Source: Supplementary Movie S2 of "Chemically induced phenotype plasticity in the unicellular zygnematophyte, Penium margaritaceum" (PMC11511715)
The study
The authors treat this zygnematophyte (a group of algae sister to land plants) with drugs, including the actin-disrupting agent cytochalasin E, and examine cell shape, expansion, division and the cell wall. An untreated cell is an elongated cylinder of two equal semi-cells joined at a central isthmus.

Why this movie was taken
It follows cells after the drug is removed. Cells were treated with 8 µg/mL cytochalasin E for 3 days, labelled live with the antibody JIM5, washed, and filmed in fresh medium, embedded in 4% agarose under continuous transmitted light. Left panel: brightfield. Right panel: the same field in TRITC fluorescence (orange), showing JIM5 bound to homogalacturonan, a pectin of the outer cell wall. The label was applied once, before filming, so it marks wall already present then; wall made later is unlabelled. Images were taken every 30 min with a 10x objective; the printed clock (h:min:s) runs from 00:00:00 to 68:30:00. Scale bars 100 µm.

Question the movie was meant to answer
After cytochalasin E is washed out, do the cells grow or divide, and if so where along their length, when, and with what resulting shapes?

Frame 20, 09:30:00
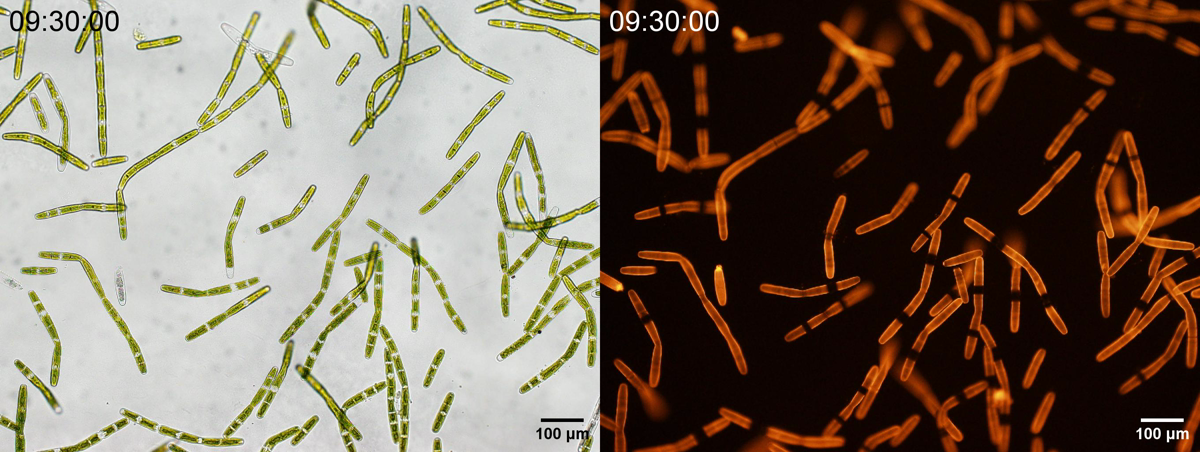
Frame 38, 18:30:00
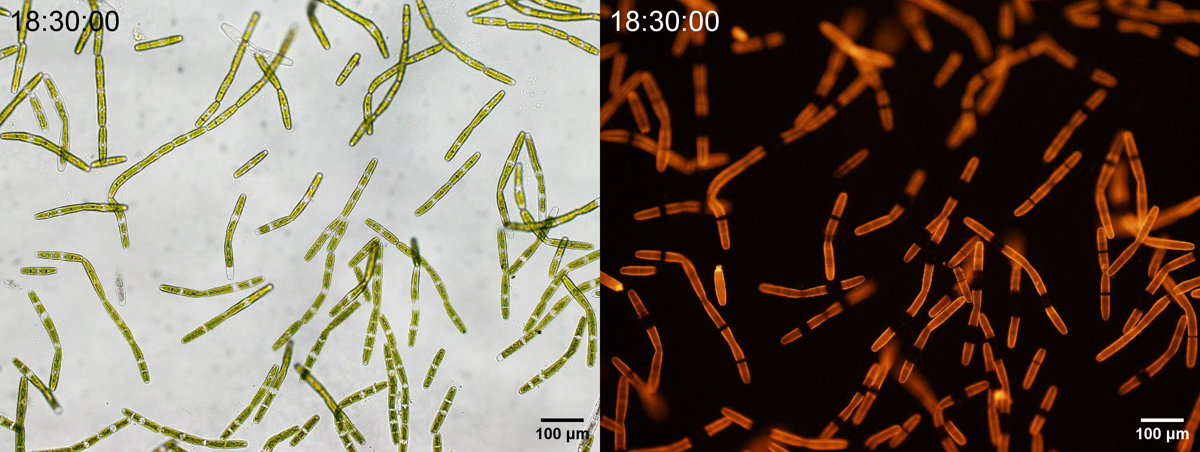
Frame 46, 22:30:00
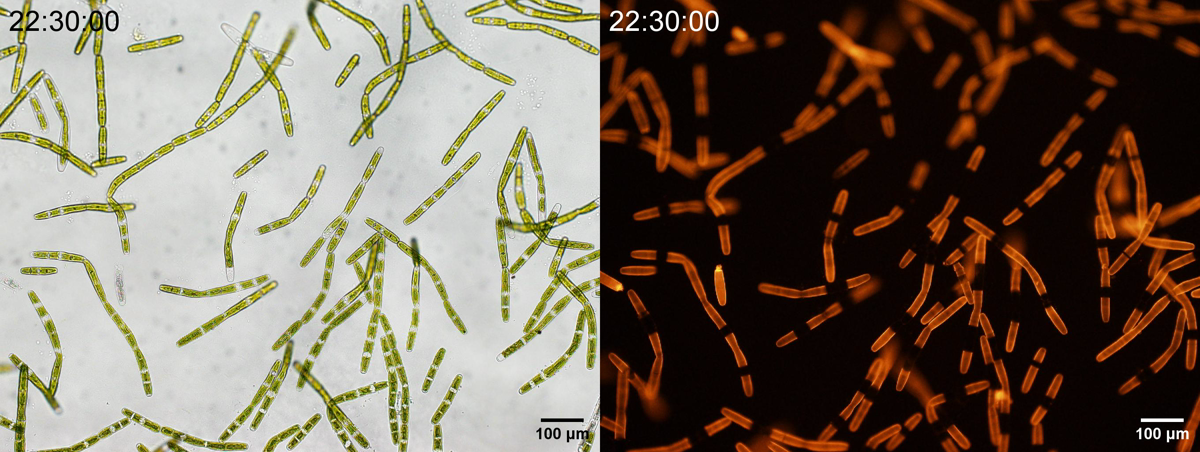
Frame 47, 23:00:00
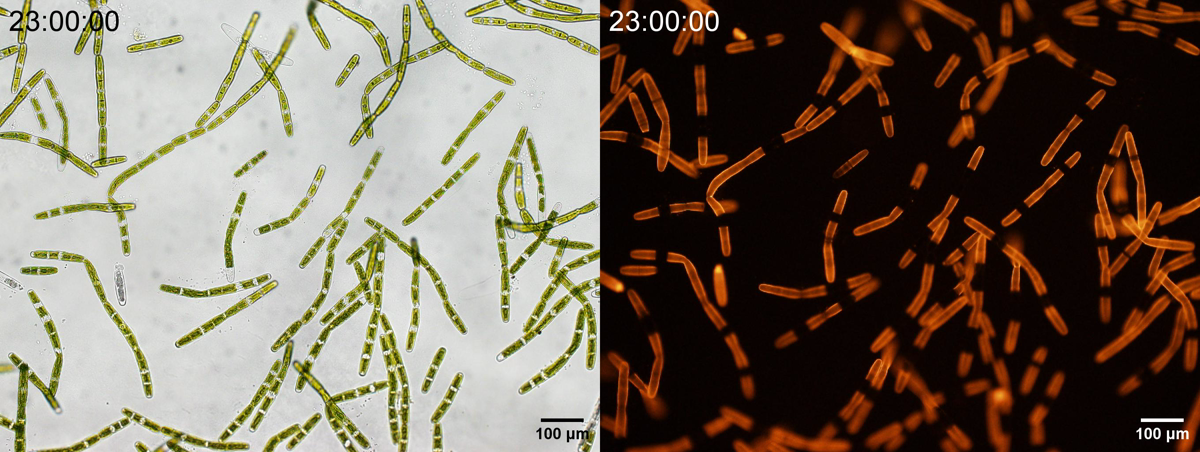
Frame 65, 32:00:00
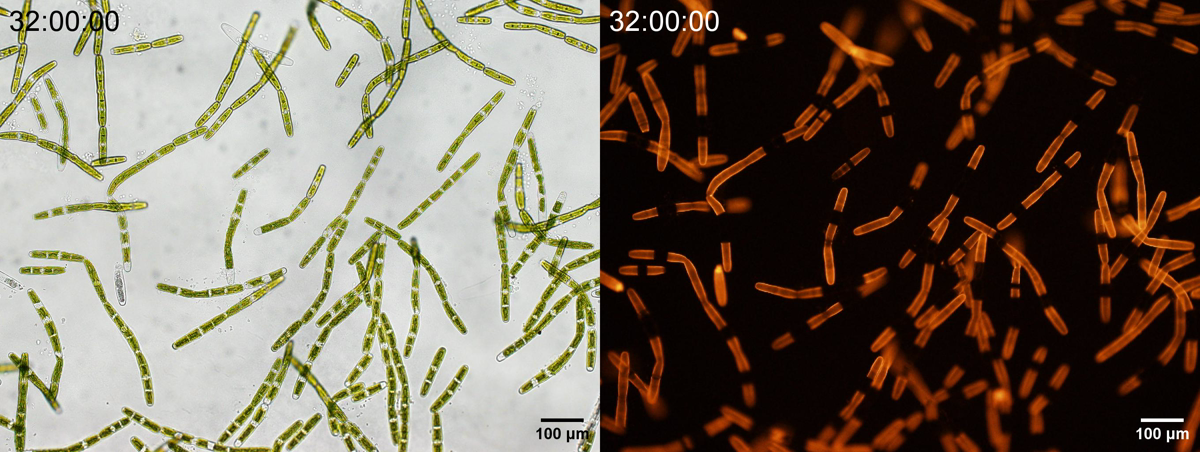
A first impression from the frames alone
The two-zone body plan passes to a middle daughter that again grows at both ends. The bent cell divides at two flanking rings and leaves two end daughters plus a middle piece carrying the closed old bend. That middle piece then opens a ring near each end again, between about 34:30 and 37:00. One failed division may thus produce a self-perpetuating double unit, while the end daughters leave as ordinary one-zone cells. The defect would then be diluted by cell number and never repaired in its own lineage. The repeated two-ring pattern is seen; that the middle piece still holds two linked units is inference.

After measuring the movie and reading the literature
Fused double algae can regrow at both ends
After the drug is washed out, some algae whose middle division had failed shed a cell from each end, and in 4 of 14 fused middle pieces examined the piece then opened a new growth ring near each end again, with none seen at the failed middle.

What cannot be tested here comes first: the movie has no nuclear stain, no septum stain and only two readable rounds. That the middle piece is two linked units, and that the defect is never repaired, are therefore inferences.

Penium inserts wall at a narrow belt and divides there. Under cytochalasin E division fails and units stay joined, each with a nucleus and growth zone (source Fig. 2); a bent two-zone cell and a partial wall ingrowth are shown in Fig. 4A and E.

The first reader's cell does what was described. Two rings opened together at frames 7-10 and isolated a labelled middle piece of 130-131 µm carrying the bend. Poles formed at both ends by about frames 32-46. Both ends opened again at frames 73-75 and the label fell to 114 µm as a band left each end. No new wall was seen at the bend through frame 138.

I examined 14 middle pieces. Four reopened at both ends: the focal cell, M2 (frames 71-72), M3 (76) and M13 (68). M4 reopened at one end only by the movie's end. M12 did not reopen within its label. Three had a late first division and cannot be judged, and five could not be scored at both ends. So the claim stands for 4 of 6 judgeable pieces, selected by eye. The eight end daughters scored each showed one ring.

Ordinary geometry suffices. In normal Penium, satellite bands beside the isthmus mark the next division sites (PMC4844280). If each half beside the failed septum keeps that system, every round removes an end cell and leaves one zone per half. Two complete cells glued at the bend would give the same count; the hinge in M12 keeps that open.

The source paper already reports permanently fused two-cell units, unrecovered fused regions and normal cells dividing off the ends. After roscovitine it shows similar middle pieces (Suppl. Fig. 3). What is added is the sight and timing of a second pair of rings.

One lead remains. In four of five reopening pieces the two rings came within an hour, which might mean shared cell-cycle control. But M4 contradicts it, M2's separated end daughters also opened close together, and end daughters opened before, with or after the middle. I give this 0.25. Nuclear and septum stains over three or more rounds would decide.

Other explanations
1. The bend holds a completed septum and the halves are separate cells stuck together (about 15%). For: gives the same 2-then-2 count; strongly pinched M12 hinges at its constriction. Against: the focal halves do not part or form visible poles at the bend in 68 h. No septum stain.
2. Middle pieces return to one zone or stop (real in some cells, frequency unknown). M4 shows one end, about 4 h before the end of the movie; M12 shows none. Delay, or growth hidden in unlabelled wall, is not excluded.
3. A special inherited body plan beyond geometry (about 5%): nothing here requires it.
4. Focus, bleaching or edge artefact (under 1%): label length steps down and discrete bands move apart, with matching brightfield poles.

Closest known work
Nearest: PMC11511715 (opened), the source paper: same movie, same main conclusion (permanently fused two-cell units that shed normal cells from their ends). Left as new: only the direct sight of a second pair of rings in 4 middle pieces, with times.
PMC4844280 (opened, passages): in normal Penium, satellite bands beside the isthmus mark the next division sites, which predicts the zones; no fused cells.
PMC7360812 (opened, one passage): pectin wall; nothing on this.
PMC3904706 (abstract only): oryzalin; no fused lineage.
Searches gave no closer open paper.

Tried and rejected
Drift, focus and image jumps as the cause: rejected. A ring by M4's lower end at frames 74-78 belongs to a neighbouring end daughter. Automatic tracks of M4, M8, M9, M10 and M12 merged with neighbours and were not used. The focal lower ring's profile time (frame 78) is late because the sampling line was offset; the zoom gives 73-75. My earlier statement that end daughters open 'usually later, 3-10 frames' was too tidy; the recheck found earlier and simultaneous cases. Movie S1 cannot test second-round zones.

